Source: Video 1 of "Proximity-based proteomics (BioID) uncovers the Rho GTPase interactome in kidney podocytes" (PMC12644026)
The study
The authors map proteins near the small GTPases RhoA, Rac1 and Cdc42 in immortalized human kidney podocytes, then use CRISPR knockout pools and zebrafish knockdown to test selected interactors. One of these is ARHGEF12, a guanine nucleotide exchange factor that activates RhoA.

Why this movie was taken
It is one of a pair comparing control and ARHGEF12 knockout podocytes. The file has no caption or label, so which of the two is shown here is unsure. Cells were plated on a laminin-coated glass-bottom dish, transfected with mCherry-paxillin (red; paxillin is a focal adhesion protein) and imaged live 24 h later. There is a single red-channel panel. The methods state one image every 2 min for about 60 min; the file has 50 frames, which does not fit that exactly, so the real time per frame is uncertain. No clock or scale bar is visible in the frames seen.

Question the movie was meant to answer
How do the podocytes and their paxillin-marked focal adhesions behave over time, for comparison between control and ARHGEF12 knockout cells?

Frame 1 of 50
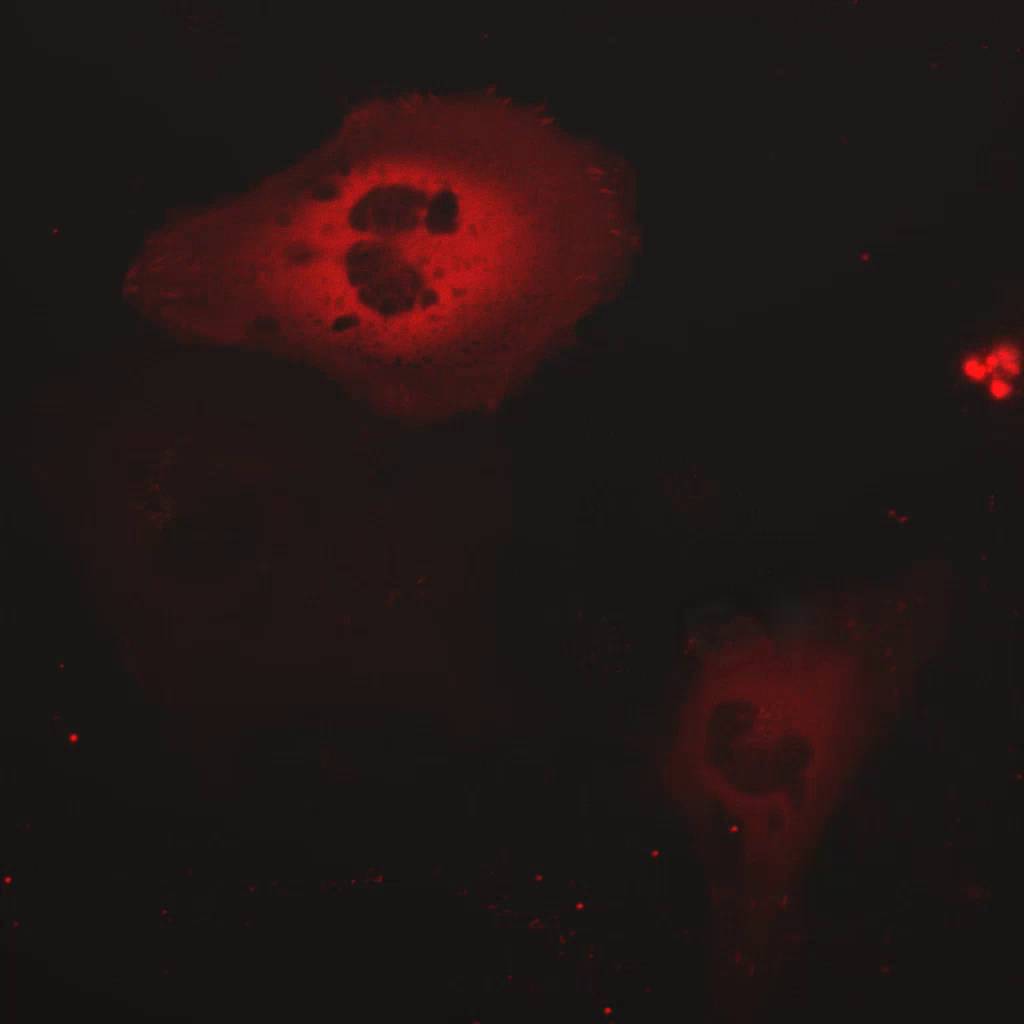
These are cultured human podocytes, cells that in the kidney wrap the filtration capillaries and must hold onto a laminin-rich basement membrane under constant pressure. They grip laminin through integrins, which recruit paxillin and other adaptors to link the membrane to actin. In adherent cells generally, RhoA drives actomyosin tension through ROCK and formins, which lets small adhesions mature and helps the cell rear detach. ARHGEF12 loads RhoA with GTP, so its loss could alter adhesion growth, turnover and movement; which genotype this is remains unknown.

The brightest podocyte is already spread and asymmetric, with a broad lamella on one side and a tapered end opposite. Most of its mCherry-paxillin is a diffuse cytosolic pool, strongest around the nucleus where the cell is probably thickest. Only a small fraction sits in short streaks at the lamella margin and the tapered tip, where integrin adhesions should bear load. The two large regions excluding paxillin are probably two nuclei or one deeply lobed nucleus, and the smaller ones probably vacuoles. A dimmer, elongated neighbour has a curved, lobed nuclear shadow, and a third cell is barely visible, as expected from uneven transfection. One frame cannot show which end leads.

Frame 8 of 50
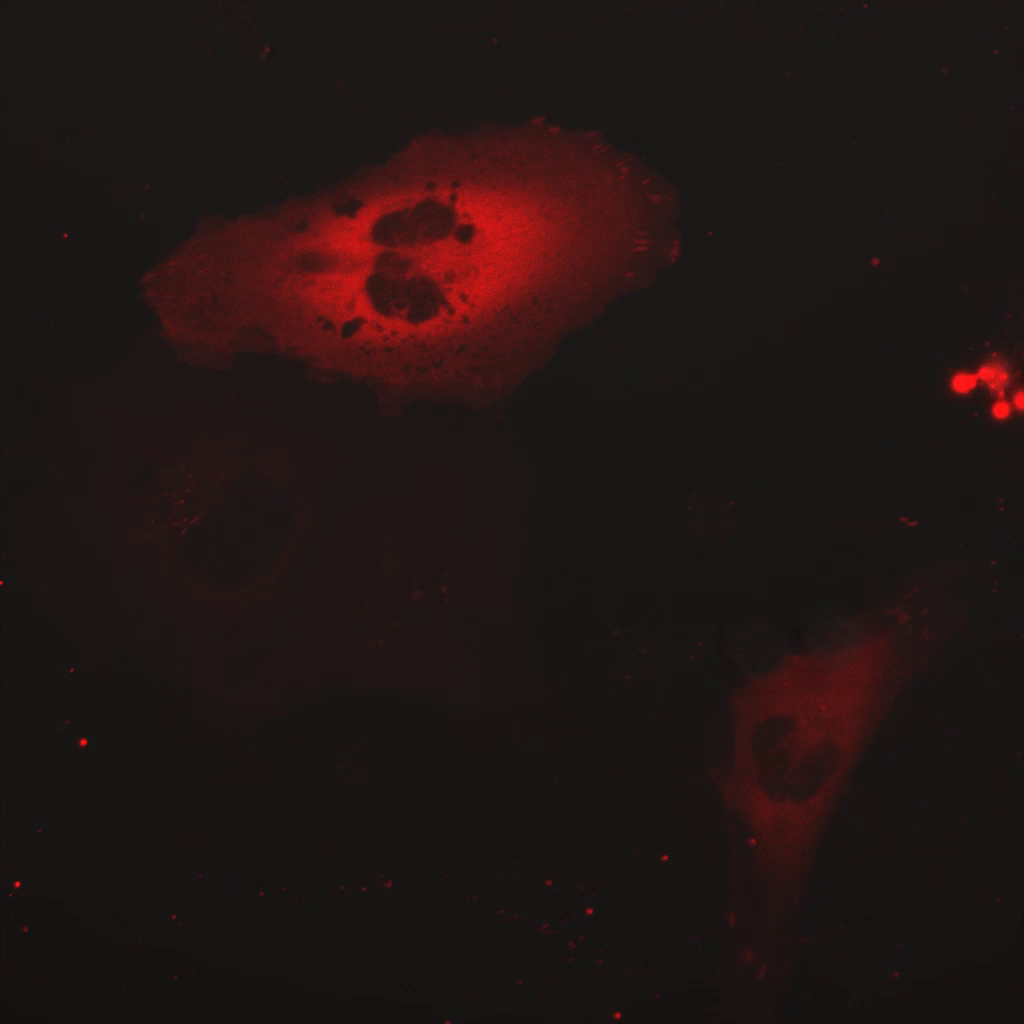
The brightest podocyte is now migrating, and its broad lamella is the front. Relative to the debris fixed on the substrate, this margin advances while the nuclear region follows more slowly and the tapered end shifts only slightly, so the cell elongates. Paxillin streaks now sit near the new leading margin, fitting adhesions assembling behind protruding actin, probably driven by Rac1 and Arp2/3. Both flanks draw inward, the upper one further, so the cell loses about a tenth of its spread area even as it lengthens. The edge toward the faint neighbour also becomes scalloped and puts out small lobes, so protrusion is not confined to the front.

The dimmer podocyte pulls in one flank, and its nucleus moves sideways, away from that flank, without travelling toward either end. Paxillin streaks at the base of its upper extension have become clearer, and its long tail stays in place. Contraction against adhesions at both ends probably narrows it.

The large compartment beside the bright cell's upper nucleus divides and shrinks early, with smaller ones visible nearby later. That supports a vacuole remodelling by fission or fluid loss, although movement out of focus could contribute.

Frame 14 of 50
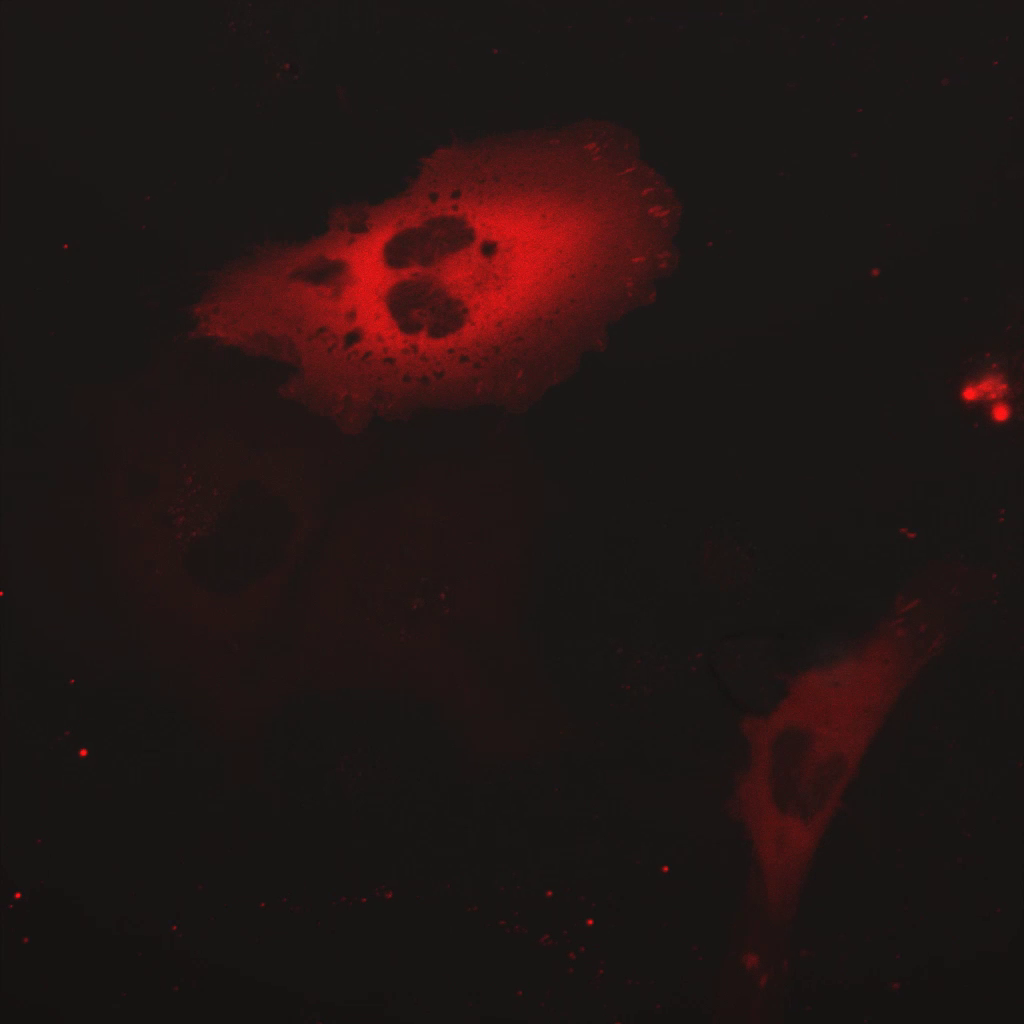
The brightest podocyte switches from elongating to pulling in its rear. Relative to the substrate debris, its tapered end retracts quickly over the first few frames and then slows, while the front holds nearly level and both nuclear shadows shift forward. The cell therefore shortens, as expected when rear adhesions give way to actomyosin tension; the recoil was partial, and the new tip still carries paxillin. Paxillin streaks are clearer just inside the stalled front, where adhesions may be strengthening under load, though whole-cell brightness fluctuates too much to compare their intensity.

Detachment is uneven: the rear flank facing the faint neighbour caves into a notch, while a lobe beside it pushes outward and acquires small paxillin streaks. A paxillin-free compartment behind the nuclei becomes sharper, probably an enlarging vacuole or one entering focus.

The dimmer podocyte keeps narrowing, and its nucleus stretches along the cell axis, probably squeezed by the inward-moving flanks. Its two ends now differ. The tail thins around persistent paxillin patches, whereas the upper extension gains longer, brighter streaks at its base and begins to spread a thin lamella at its tip in the last frames. The upper end is therefore becoming a front as well as an anchor.

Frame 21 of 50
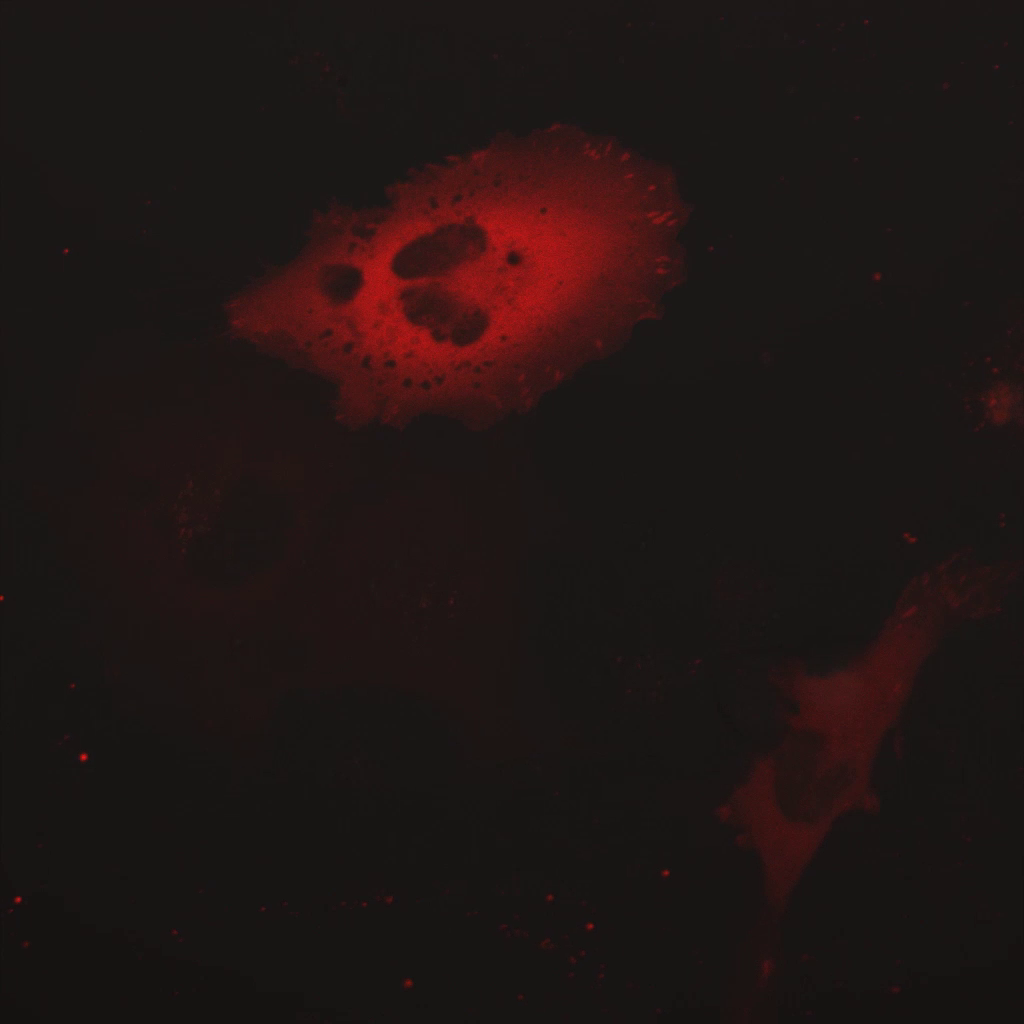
The brightest podocyte resumes pulling in its rear, now steadily rather than by sudden recoil. Its tapered end retracts relative to the substrate debris while the front gains only a little ground, so the cell shortens and its nuclei move slightly forward. The rear notch flattens as the adjoining lobe's rear side draws in, suggesting that actomyosin tension is spreading along this flank. Paxillin streaks inside the front stay largely in place and probably provide the traction; streaks on the upper flank become clearer, though focus may contribute.

The compartment behind the nuclei changes from an elongated shape to a larger, rounder one and travels forward with the cell body. This fits a vacuole rounding and perhaps swelling, although a changing optical section could enlarge it.

The dimmer podocyte turns its upper extension into a leading edge: the tip spreads outward as a thin fan and fills with many fresh paxillin streaks, fitting new adhesions forming behind protrusion. Behind it, the body becomes more angular. One flank caves in between pointed extensions, the lower of which carries a paxillin spot, and small projections form on the opposite side. The tail narrows further, so the cell is polarizing away from it.

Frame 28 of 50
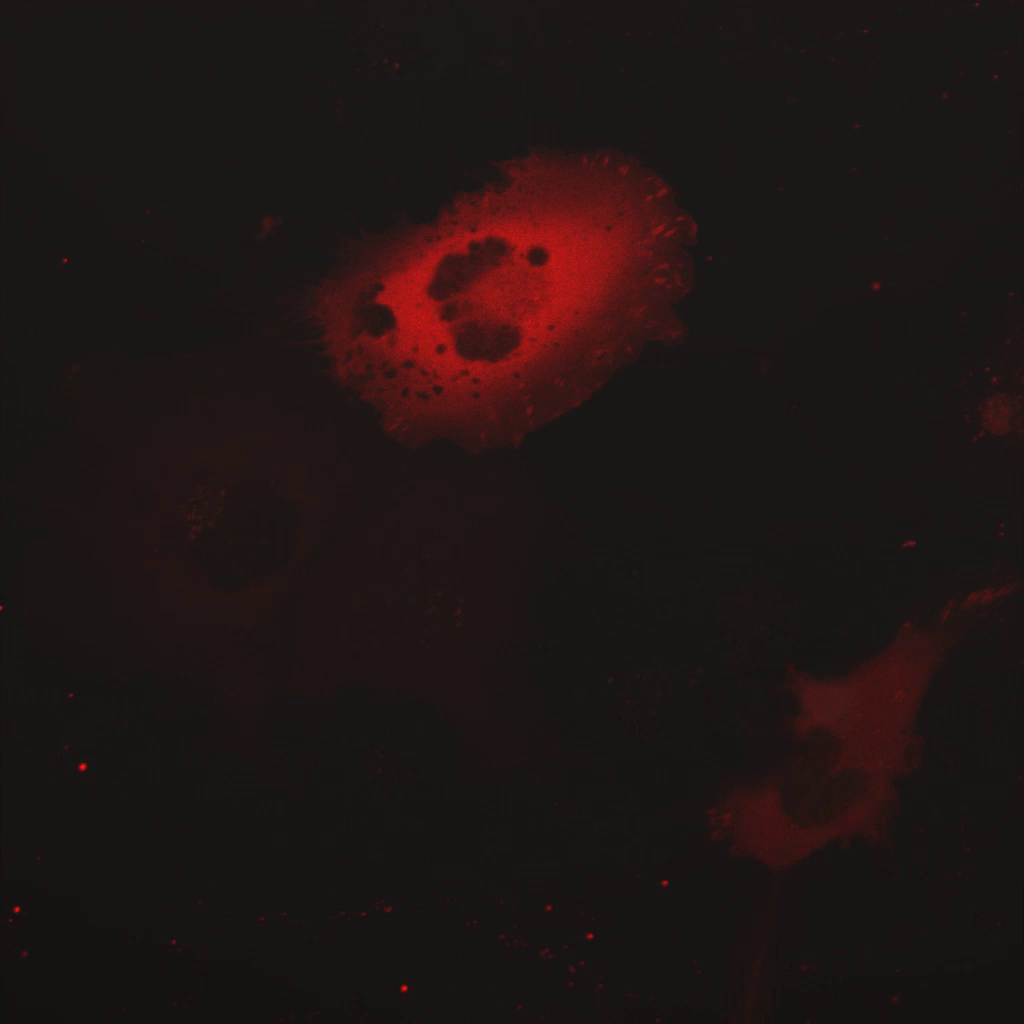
The brightest podocyte now lets go of its rear. The tapered end creeps at first, then retracts faster toward the end of the interval, leaving faint retraction fibres where the tip was attached. This fits actomyosin tension overcoming the last rear adhesions, the step RhoA–ROCK signalling commonly supports. The front holds almost level, its paxillin streaks persisting, so the cell becomes shorter and blunter. The upper flank also caves in, while the flank facing the faint neighbour spreads a lobe and then partly withdraws it.

The nuclear shadows move forward and become more lobed, curving around a granular pocket where paxillin is dimmer than in the surrounding cytoplasm, perhaps because packed organelles exclude cytosol. Their closer association slightly favours one lobed nucleus over two, but is not decisive. The compartment ahead of them enlarges, while the rear one blurs, then reappears smaller and irregular; vacuole remodelling or a changing focal plane could explain both.

The dimmer podocyte loses its new front: the upper fan reaches its widest early, then collapses into a narrow strand with its paxillin streaks lined up along it, as expected for adhesions still held under tension. The body backs out of its tail, leaving a thin thread, and spreads a paxillin-tipped foot on the lower flank, so it shortens and broadens.

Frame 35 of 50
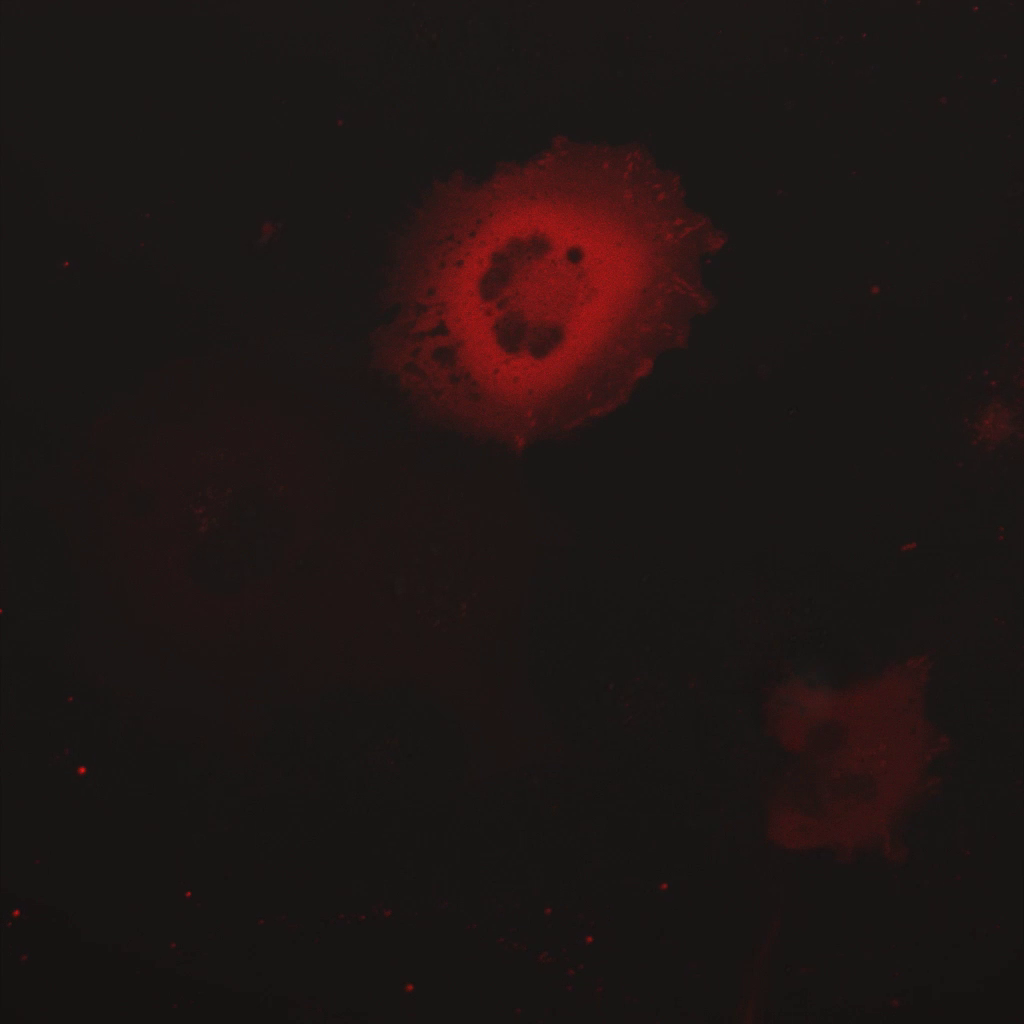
The brightest podocyte draws in the last of its tapered tail and regains some forward movement. The tail moves quickly at first, while the front gains a smaller distance and becomes jagged, with paxillin streaks at and behind its points. Adhesions probably hold these points as the edge between them lags. The caved-in upper flank spreads a new lamella early, and a pointed lobe on the opposite flank extends, then shrinks to a paxillin-marked tip. Protrusion beside the collapsing tail makes the cell rounder and less polarized. The rear compartment breaks into small, slit-like spaces, consistent with vacuole collapse or fission as the cytoplasm there thins, though focus may contribute.

The dimmer podocyte loses its upper anchorage: the strand recoils within the first few frames, then the lower paxillin-bearing corner pulls in near the end. Stored tension probably drove these releases. On the notched flank an arm of cytoplasm curls around a gap and closes into a rounded lobe, next to a rounded body without its own paxillin signal that has lain against this cell since the start, probably a dead cell or debris. The edge may be bending around the body or trying to engulf it. Small spikes form on the opposite side, leaving a compact, angular cell. Both cells can detach adhesions, but that does not reveal genotype.

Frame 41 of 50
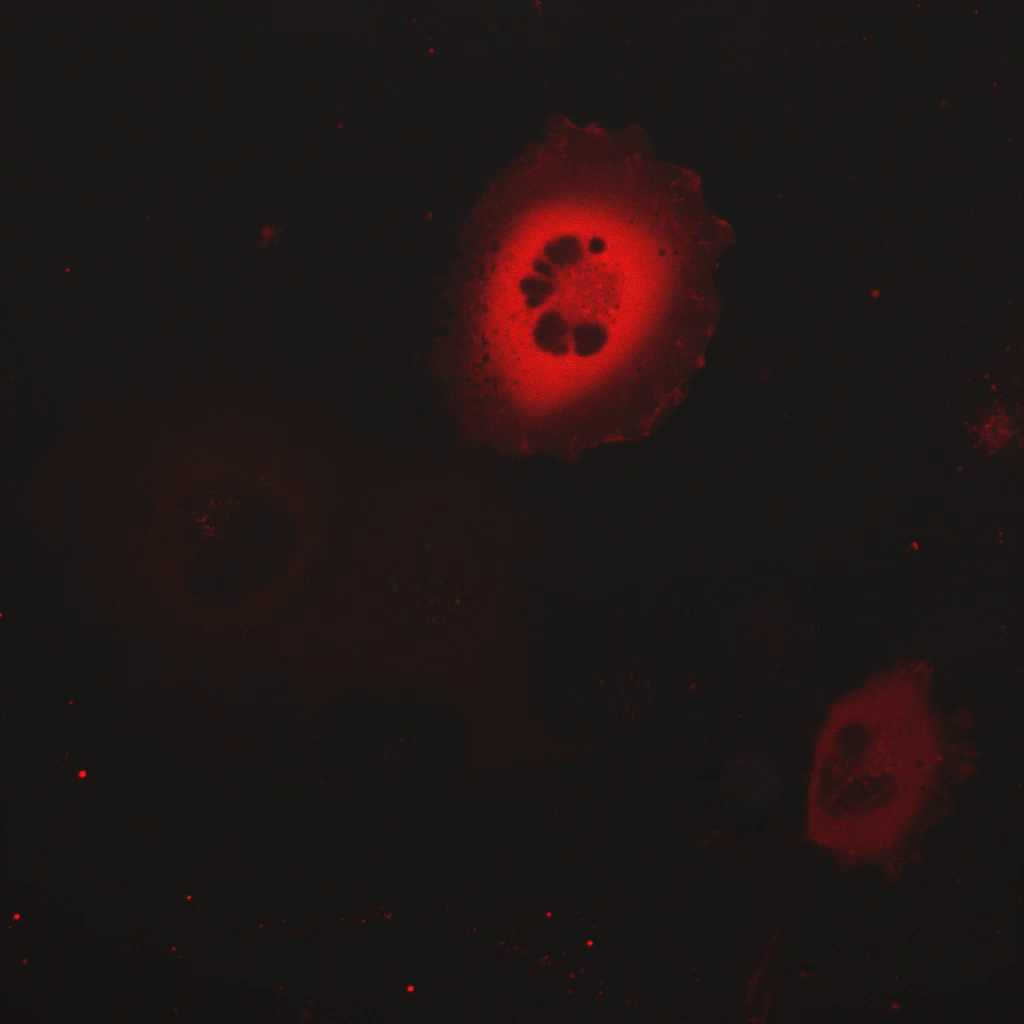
The brightest podocyte keeps pulling in its rear and becomes compact. Its back edge moves steadily toward a nearly stationary front, carrying the nuclei forward, while the upper margin spreads. A blunt lobe also extends toward the faint neighbour, then merges into a broader edge. Protrusion is now distributed around the cell instead of confined to one front. The perinuclear cytoplasm appears brighter, probably because the contracted body is thicker, but a shifted focal plane may contribute and could also hide basal paxillin streaks. The largest remaining rear vacuole shrinks into a small cluster and disappears, leaving only tiny vacuoles along the rear.

The nuclear shadows resolve into rounded lobes around the granular pocket, perhaps the centrosome–Golgi region. This fits a multilobed nucleus, although separate nuclear fragments remain possible.

The dimmer podocyte withdraws the lobe on its notched flank as the rounded body slides off and comes to lie apart from it, so whatever contact they had does not last. That flank then becomes a smooth, taut edge, suggesting cortical contraction, while the opposite flank keeps small spikes. Its old tail persists on the substrate as a paxillin-containing strand, joined to the cell by a thread too thin to follow throughout.

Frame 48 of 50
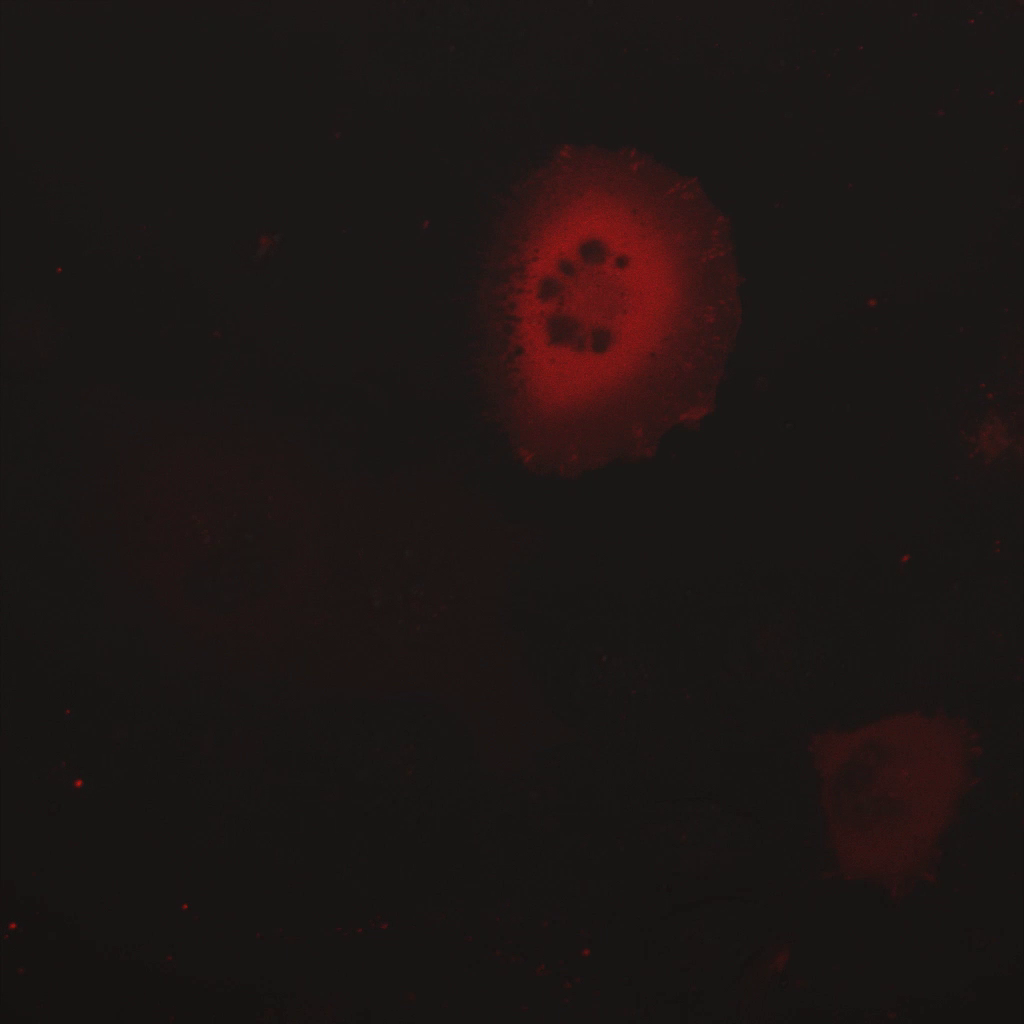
The brightest podocyte repolarizes and moves forward again. Relative to the substrate debris, its rear edge draws in while the middle of the front gains ground, bulging into a smooth arc by the end. Paxillin streaks now lie behind this edge as well as at it, fitting renewed protrusion past existing adhesions. An upper lobe at the rear side spreads with paxillin at its corner, then collapses within about one frame near the end, so this attachment did not hold. A lower lobe persists, with paxillin spots near its tip. The nuclear lobes move forward and become rounder around the central pocket, without settling whether they connect, and small vacuoles crowd along the retracting rear.

The dimmer podocyte spreads paxillin-marked feet at its lower end, then abruptly retracts its upper extension and opens a new upper corner on the formerly taut flank, becoming four-sided. Its old tail strand gathers into a compact clump and begins to slide toward the cell body. This fits late release of the distal tail followed by recoil along a thin tether, more than a fragment simply left behind.

The faint neighbour draws its thin margin in toward the nucleus, while the faint area beside it hardly shrinks. Overall dimming also affects debris, so it does not show paxillin loss.

